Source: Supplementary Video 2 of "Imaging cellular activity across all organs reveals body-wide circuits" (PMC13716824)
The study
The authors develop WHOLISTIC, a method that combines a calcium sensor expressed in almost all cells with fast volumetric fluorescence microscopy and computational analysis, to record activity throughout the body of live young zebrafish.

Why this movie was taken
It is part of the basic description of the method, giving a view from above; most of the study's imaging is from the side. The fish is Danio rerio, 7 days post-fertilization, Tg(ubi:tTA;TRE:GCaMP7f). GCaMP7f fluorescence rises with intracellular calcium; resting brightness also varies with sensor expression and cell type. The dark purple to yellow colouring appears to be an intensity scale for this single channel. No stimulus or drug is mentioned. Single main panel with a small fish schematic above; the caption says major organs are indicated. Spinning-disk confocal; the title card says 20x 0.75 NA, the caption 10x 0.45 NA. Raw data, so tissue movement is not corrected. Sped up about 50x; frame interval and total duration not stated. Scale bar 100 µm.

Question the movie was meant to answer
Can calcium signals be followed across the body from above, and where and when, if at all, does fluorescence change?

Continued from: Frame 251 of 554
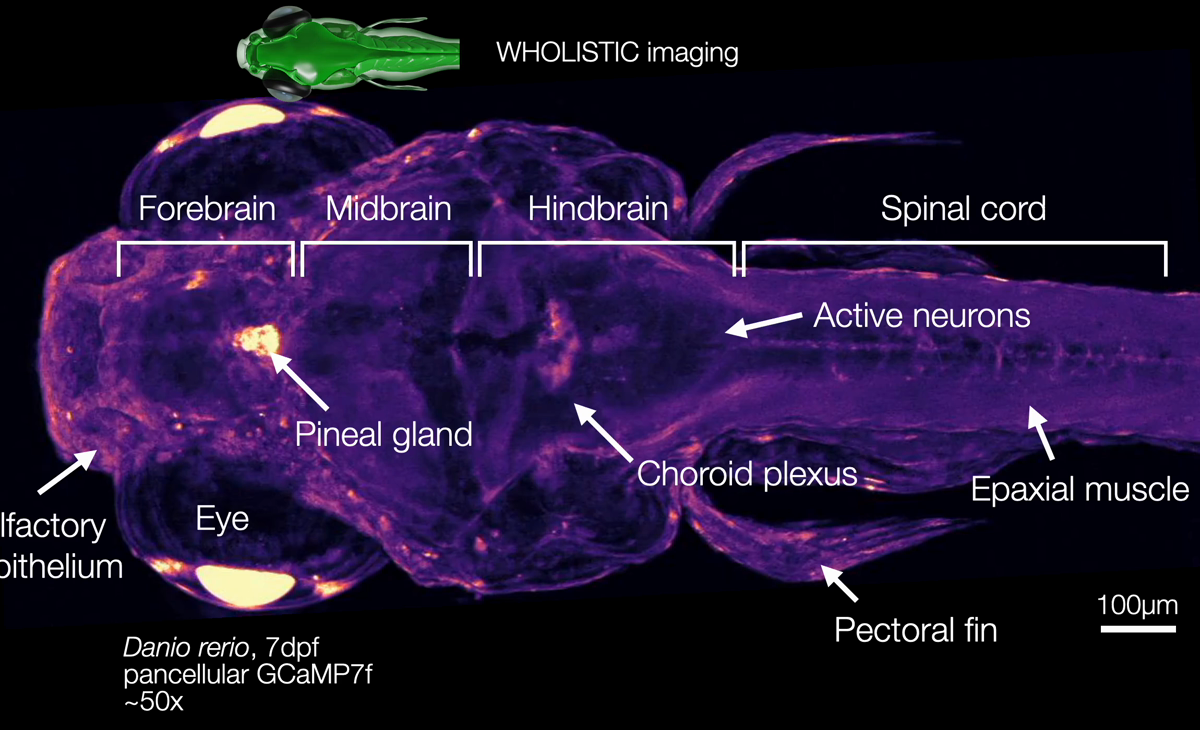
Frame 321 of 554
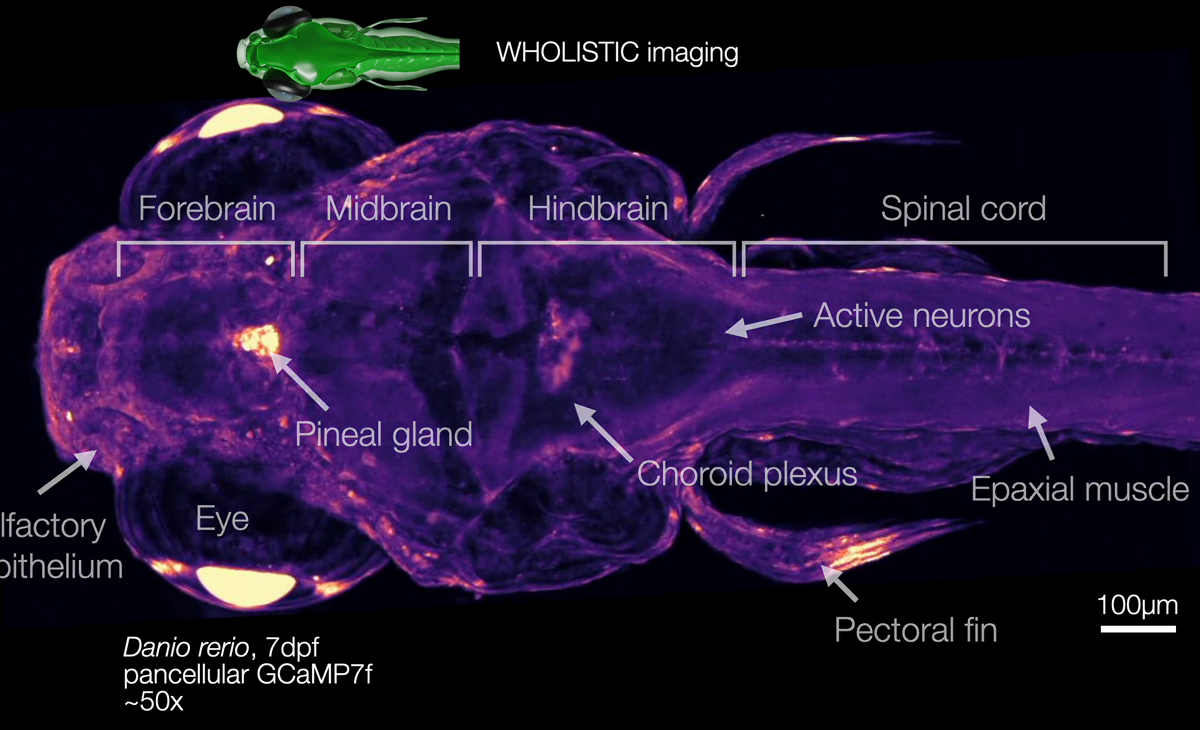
The pectoral fins give the clearest calcium rise so far: streaks in the outer half of the labelled fin brighten from about frame 298, peak near 316 and are still strong at 321, while the fin largely holds its place. The opposite fin has its own bouts, along its length at 286 to 291 and near its base at about 306 to 312, so the two sides are not in step.

The image is renewed about every three frames, roughly five seconds of life if the movie plays at 30 frames a second, so the labelled fin stays bright for some 40 seconds, far longer than a twitch. In larvae of about this age the fan-shaped abductor and adductor muscles overlie the proximal endoskeletal disc, with a membrane beyond it (PMC4097112). Streaks this long-lasting and this far out more probably lie in fin-fold mesenchyme or skin than in muscle, although repeated firing of fibres near the disc's edge is not excluded.

Scattered cells on the snout and forebrain surface also change individually, some already by about 270; one forebrain patch dims while a nearby spot appears. Pineal, choroid plexus and epaxial muscle show no clear change, nor does the unobscured side of the caudal hindbrain beside the arrow.

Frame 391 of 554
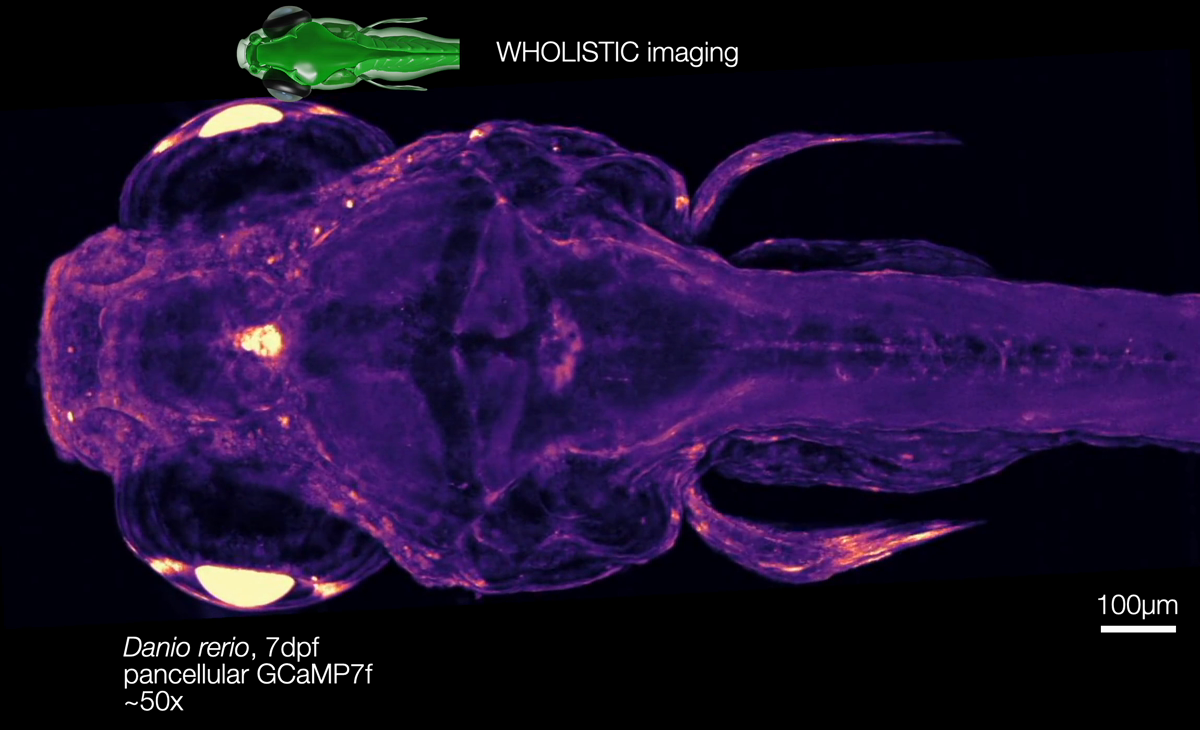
The caudal hindbrain now fires at the site labelled earlier as active neurons: two clusters, mirrored about 40 µm apart across the midline, flash at 339 and again at 382, together with a string of spots along some 300 µm of spinal cord. Each volley drops to under half by the next volume and is gone within two or three, roughly 15 seconds. The mirrored, repeatable sites fit neurons; the plane is dorsal, so sensory as well as premotor cells are possible. Rounded surface cells over the head and eyes, up to about 30 µm across, brighten in the same volumes, so a shared trigger is likely. The body shifts by no more than about a micrometre, although a brief depth change cannot be ruled out.

One volume before the first volley, at 337, tissue behind both ears flashes with a smooth sheet over the labelled fin's proximal half, probably head or girdle muscle and fin muscle contracting.

The epaxial muscle fires too, at 363 to 365: the foremost myotomes beside the caudal hindbrain and parts of both flanks brighten for a single volume, unevenly between sides, so sarcoplasmic reticulum calcium is released and cleared within seconds. The hindbrain clusters do not join. The labelled fin's distal streaks fade by 333, then rebuild from 376 with a peak near 382.

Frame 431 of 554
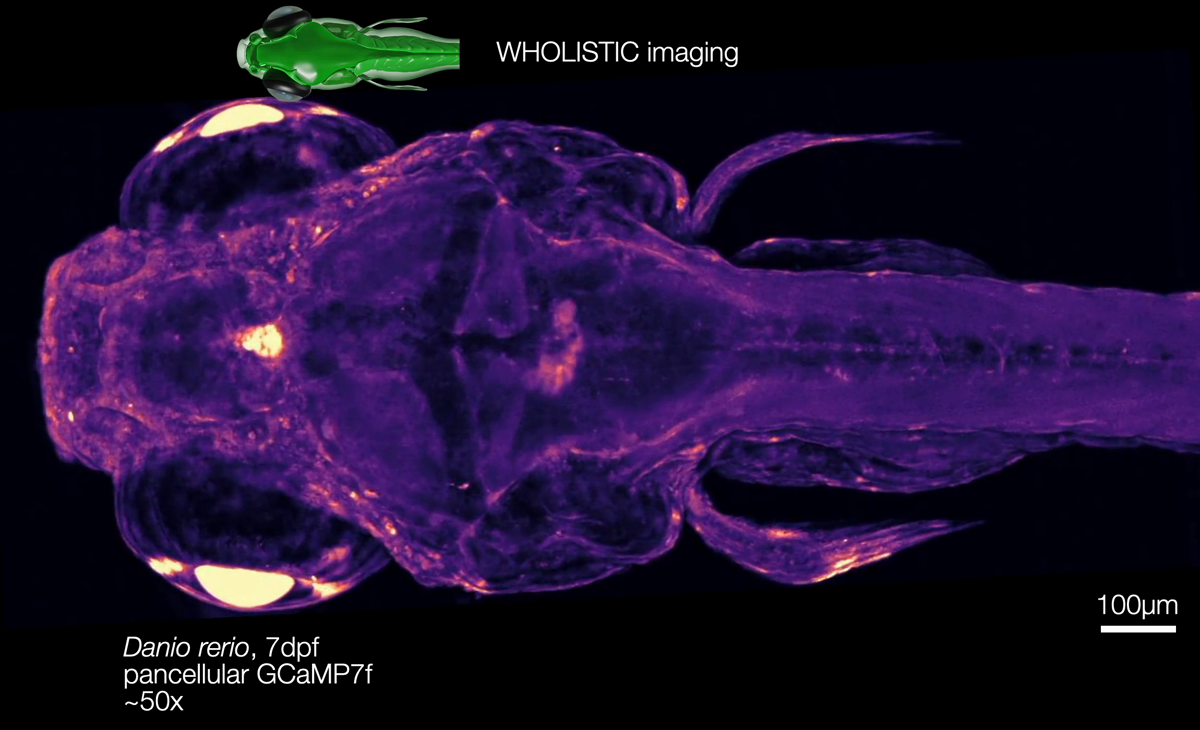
The caudal hindbrain repeats its volleys: the same mirrored clusters flash at 394, most strongly, then more weakly at 412 and 424, with spots along the spinal cord each time, and are quiet again by 430. The epaxial muscle stays unchanged throughout, so this activity is not enough to drive the trunk. Many surface cells over the head flash in the same volumes, which points to a body-wide trigger acting on skin and nervous system together, such as arousal or an attempted movement; single cells also flash at other times, one beside a fin base around 400 to 404.

Both pectoral fins light as a smooth sheet for the single volume at 409 to 411, just before the 412 volley, as muscle would in a brief fin beat; fin-only bouts are known in larvae (PMC4097112). The slower distal streaks dim by 418 and rebuild by 431 in one fin.

The choroid plexus gives its clearest rise, beginning with the volley at 424 and reaching about a quarter above its former display level by 431. In other secretory epithelia, IP3-driven store release produces slow rises like this and can tune ion and fluid transport. Rounded patches extend forward beyond the plexus at the same time, so overlying skin probably contributes.

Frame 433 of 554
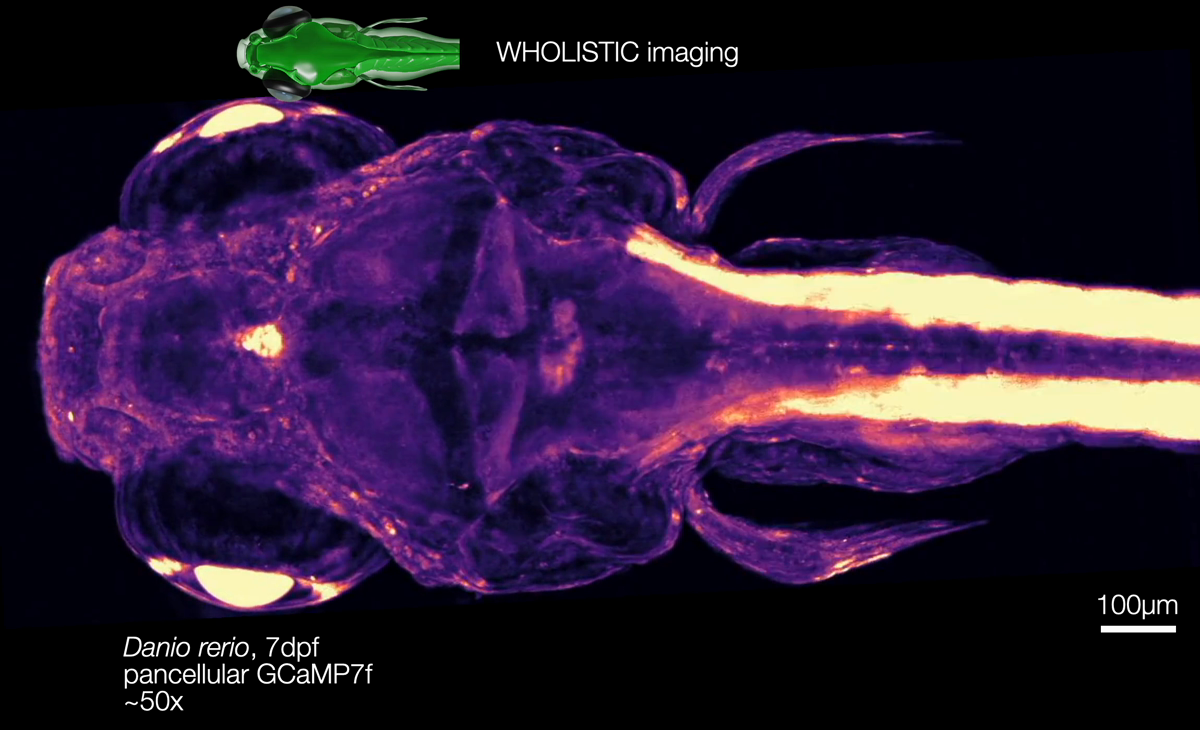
The epaxial muscle now fires on both sides of the trunk: myotomes that were dim at 431 saturate the scale by 433, within about one volume, probably some five seconds. Motor neurons most likely depolarized the fibres, opening ryanodine receptors and flooding the cytosol with sarcoplasmic reticulum calcium. Larval swimming normally alternates left and right many times a second, so sampling this slow could merge alternating strokes into one bilateral signal; true co-contraction is also possible.

The mirrored caudal hindbrain clusters flash in the same volume, well above the tissue between and just in front of them, so glow from the muscle does not explain them. Some spinal spots brighten too. This is the one volley that coincides with a trunk burst, and the sampling cannot say whether the neurons lead the muscle or respond to its movement.

The trunk shifts by less than a micrometre, so the fish is probably held in place, and motion alone cannot explain so large a rise. One side saturates as far forward as the back of the head, while the other fades toward the fin base, from uneven recruitment or a tilted plane. The pectoral fins do not join, as in fast swimming, when larvae elsewhere hold them against the body (PMC4097112). The choroid plexus stays raised.

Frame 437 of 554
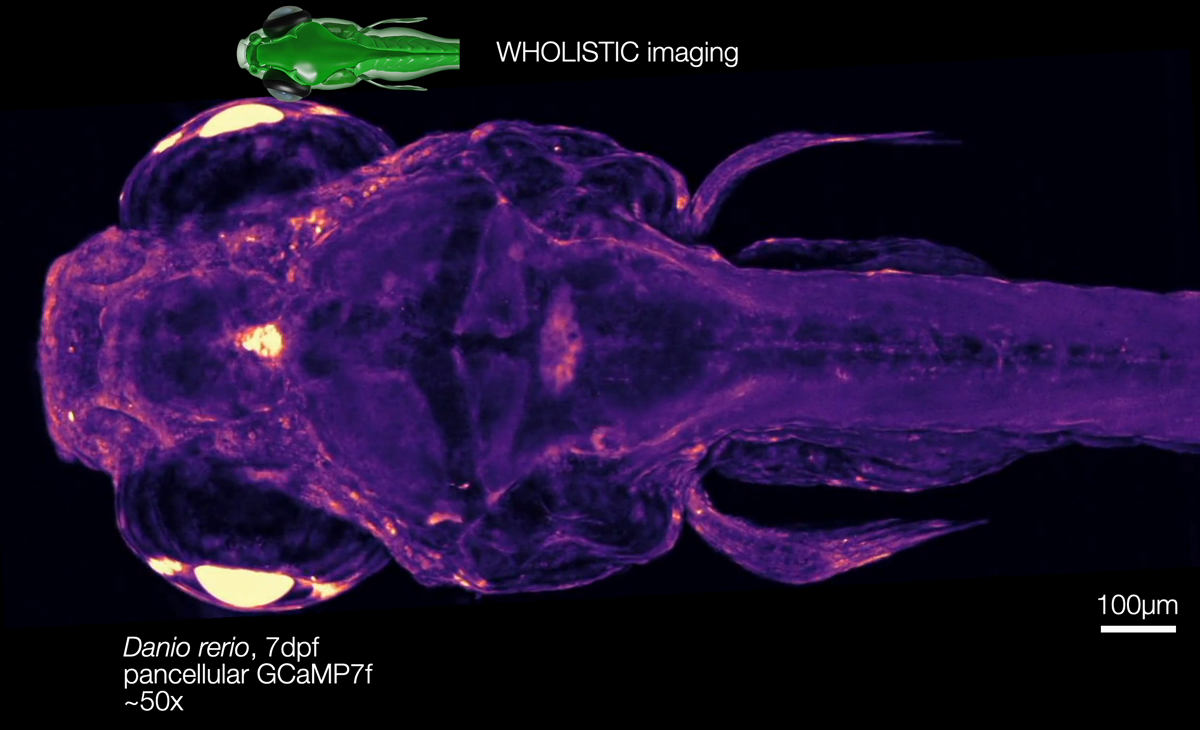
The epaxial muscle clears its calcium on both sides together: myotomes that saturated the scale through 435 are back to an even, dim level by 436, one volume later and probably within about five seconds. SERCA pumps most likely returned the calcium to the sarcoplasmic reticulum, helped in fast fibres by the buffer parvalbumin. So quick a return favours a brief swim-like burst over prolonged contracture, but sampling is too coarse to separate left from right strokes. The flank glow vanishes with it, as either hypaxial muscle or scattered light would. The caudal hindbrain clusters fall to a weak remainder in the same step, so neurons and muscle quieten together.

The choroid plexus stays raised and looks more evenly bright, although its brightest end is already fading. The patches in front of it have gone, so cells outside the plexus do not account for all of its signal, and this slower signal outlasts the muscle burst. Small cell groups brighten behind one eye, near the ear and beside the hindbrain; skin strained by the contraction could respond this way, though similar flashes preceded it. The distal streaks of one pectoral fin dim, continuing their separate bouts.

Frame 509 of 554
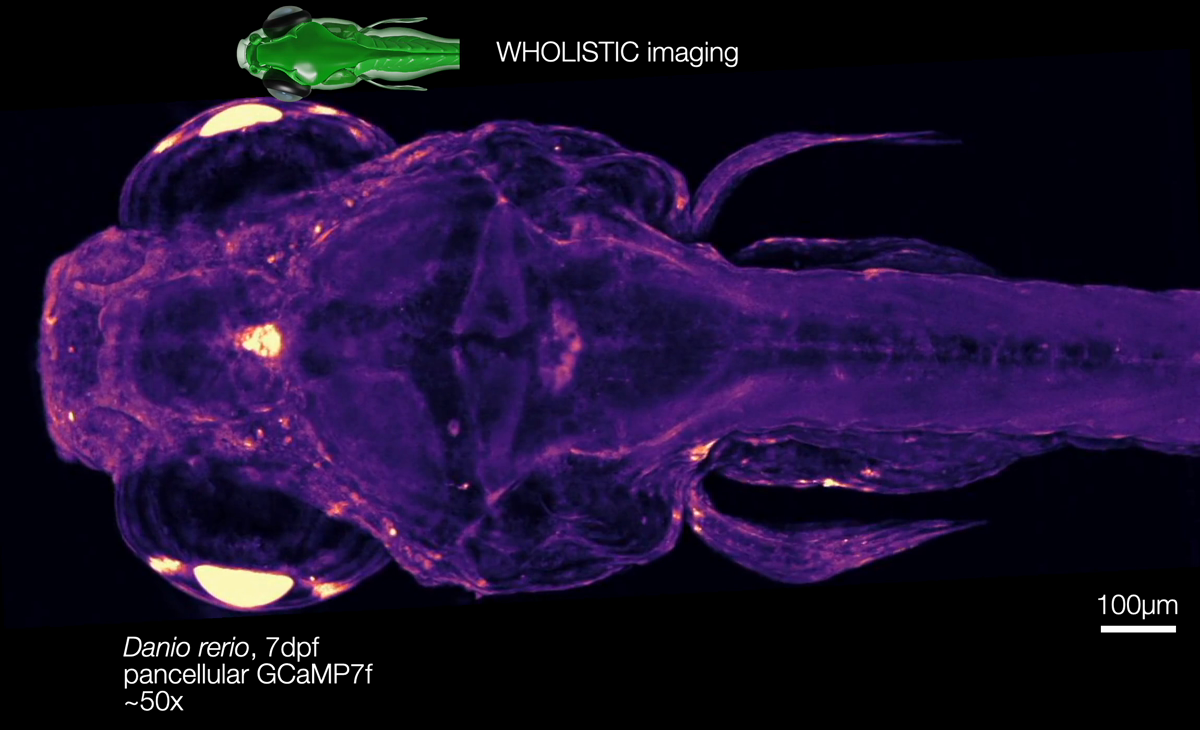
The epaxial muscle fires twice more, each time for a single volume and far more weakly than at 433. At 442 to 444 only one side lights, with its individual myotomes visible, its flank and a smooth sheet over the proximal half of the same-side pectoral fin, while the opposite trunk stays at rest; the opposite fin base brightens less. One-sided recruitment like this is what a turn would use in a free fish. At 460 to 462 both sides rise, one about twice as much as the other, and are dim again by 463; a streak at the base of the fin on the weaker side flares with them. So fins and trunk can be active together, unlike in the earlier burst.

The choroid plexus returns to its former level by about 445, over some three volumes, as store refilling and calcium extrusion would produce; one end brightens briefly again near 473.

Rounded cells keep flashing over the head, over the cerebellum at 449 and beside the midbrain midline at 497, and their number rises together at 445, 472 and 496. The first of these comes one volume after the one-sided contraction, so strain could trigger it, but the other two have no visible contraction just before them. The caudal hindbrain clusters give no volley; only a few faint spinal spots appear at 445.

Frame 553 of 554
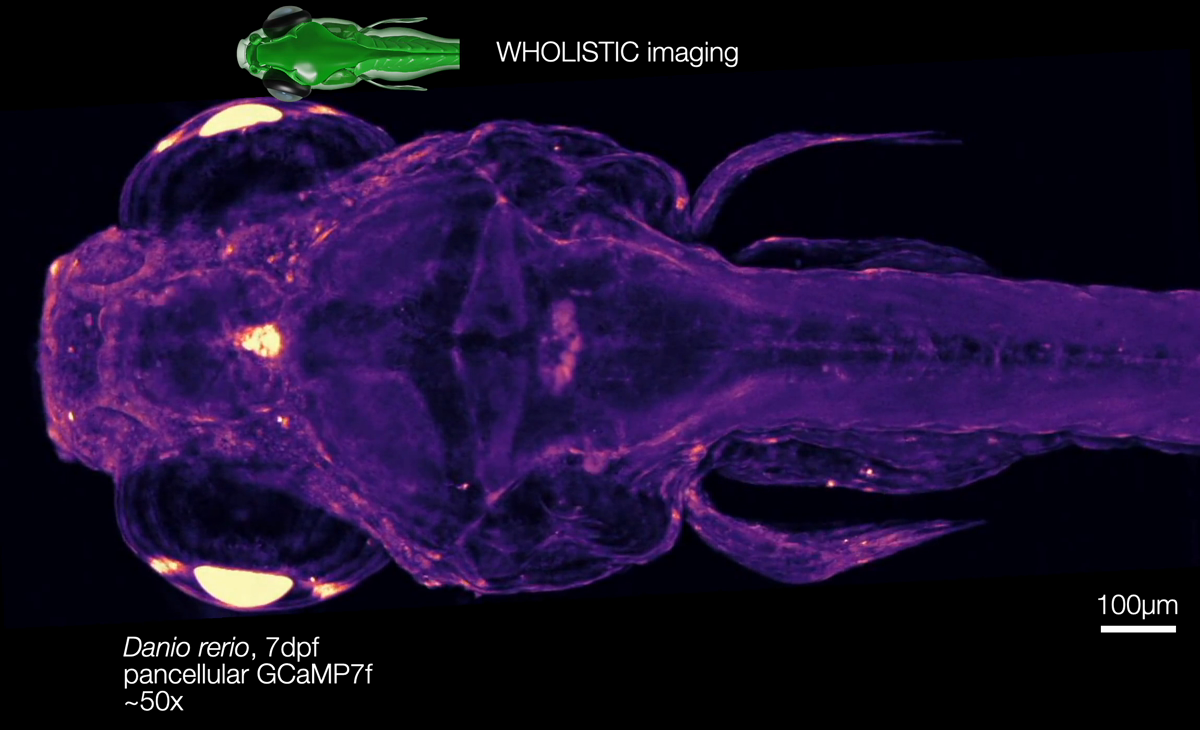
The larva ends the recording with its local calcium signals still cycling, though less intensely, and its trunk muscle at rest. The flare at one pectoral fin base at 509 is mostly gone by 516, when streaks along that fin brighten and then dim by 524, so the fin continues its bouts without the trunk: the epaxial muscle stays evenly dim in every view.

Single rounded cells keep lighting at new sites, over the midbrain at 524, the hindbrain and an eye at 538 and the ear margin at 553. None visibly spreads to neighbours. They are fewer now, and no burst of flashes appears across the head; the mirrored caudal hindbrain clusters are silent too. That the body-wide flashes and the neuronal volleys are absent together fits the shared trigger suggested earlier, leaving only cell-by-cell release.

The choroid plexus holds a patchy band until 546, then looks fuller and smoother at 553. This could be a second slow rise, but trunk-midline detail changes too, so a focus shift is equally possible.

From above, then, caudal hindbrain and spinal volleys, trunk muscle, fin and probable skin signals can all be followed, the neurons and muscle mainly as one- to three-volume flashes.

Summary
A zebrafish larva uses calcium differently in each tissue: neurons and skeletal muscle raise and clear it quickly, while epithelia often raise it slowly or cell by cell. The first 140 or so frames are titles. The larva fades in by 149, nears full level at 161, and is a held image until 250. From 251 a new image appears about every three frames, probably some five seconds apart.

The caudal hindbrain gave six volleys in mirrored clusters beside the midline, with spots along the spinal cord, at 339, 382, 394, 412, 424 and 433, each gone within about three volumes. The epaxial muscle fired for single volumes at 363 (both sides, partly), 433 (both sides, saturating), 442 (one side) and 460 (both sides, uneven), fitting sarcoplasmic reticulum release followed by SERCA uptake. The pectoral fins showed two patterns: smooth proximal sheets for one volume at 337, 409 and 442, probably muscle, and slower distal streaks lasting tens of seconds (298–323, 376–395, 403–431), probably mesenchyme or skin. Rounded surface cells flashed singly and in bursts. The choroid plexus brightened from 424 and returned by about 445. The pineal gland and lenses stayed near saturation, so changes there could be hidden.

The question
The movie answers it largely yes. Calcium signals can be followed from above in epaxial muscle (clearest at 431 to 433 to 436, where the trunk shifts by less than a micrometre), in the labelled hindbrain neurons and spinal cord (339–433, with the tissue between the clusters nearly unchanged), in the pectoral fins (286–524) and in surface cells, which change while neighbouring tissue stays steady. The choroid plexus rise (424–440) is likely, since it outlasts the patches beside it, but overlying skin or a focus shift could add to it; its change at 553 is ambiguous. No volley was seen before 339 or after 433, apart from faint spinal spots at 445. Frames 1–250 give no dynamics, order within a volume cannot be resolved, and real durations remain estimates.

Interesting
1. The hindbrain volleys mostly occurred without trunk muscle; only the one at 433 coincided with a trunk burst, and the contractions at 363, 442 and 460 had no clear volley. Two volleys, at 339 and 412, came one volume after probable fin muscle activity. The cells could therefore be premotor, or sensory cells responding to movement, as the dorsal plane allows. I am confident of the volleys, much less of the cell class. Cell-type-specific GCaMP with faster imaging, with and without neuromuscular blockade, would separate the two.

2. Surface cells flashed in bursts in the same volumes as five of the six volleys (their number roughly doubled to rose ninefold), and again at 445, 472 and 496 without one. A shared trigger such as arousal, or strain from movement, is plausible, and a brief focus change is not fully excluded. I am fairly sure of the timing, moderately of the skin identity. Keratinocyte-specific GCaMP with a calcium-independent red reference, during paralysis or with mechanosensitive channels blocked, could test it.

3. The choroid plexus rise began in the same volume as the volley and surface burst at 424, before the muscle burst, and outlasted it. This could be store-driven calcium tuning cerebrospinal fluid secretion, or part of the same arousal signal. Confidence is low to moderate, from one clear episode. Plexus-restricted GCaMP with a red reference, recorded over many events, would test it.

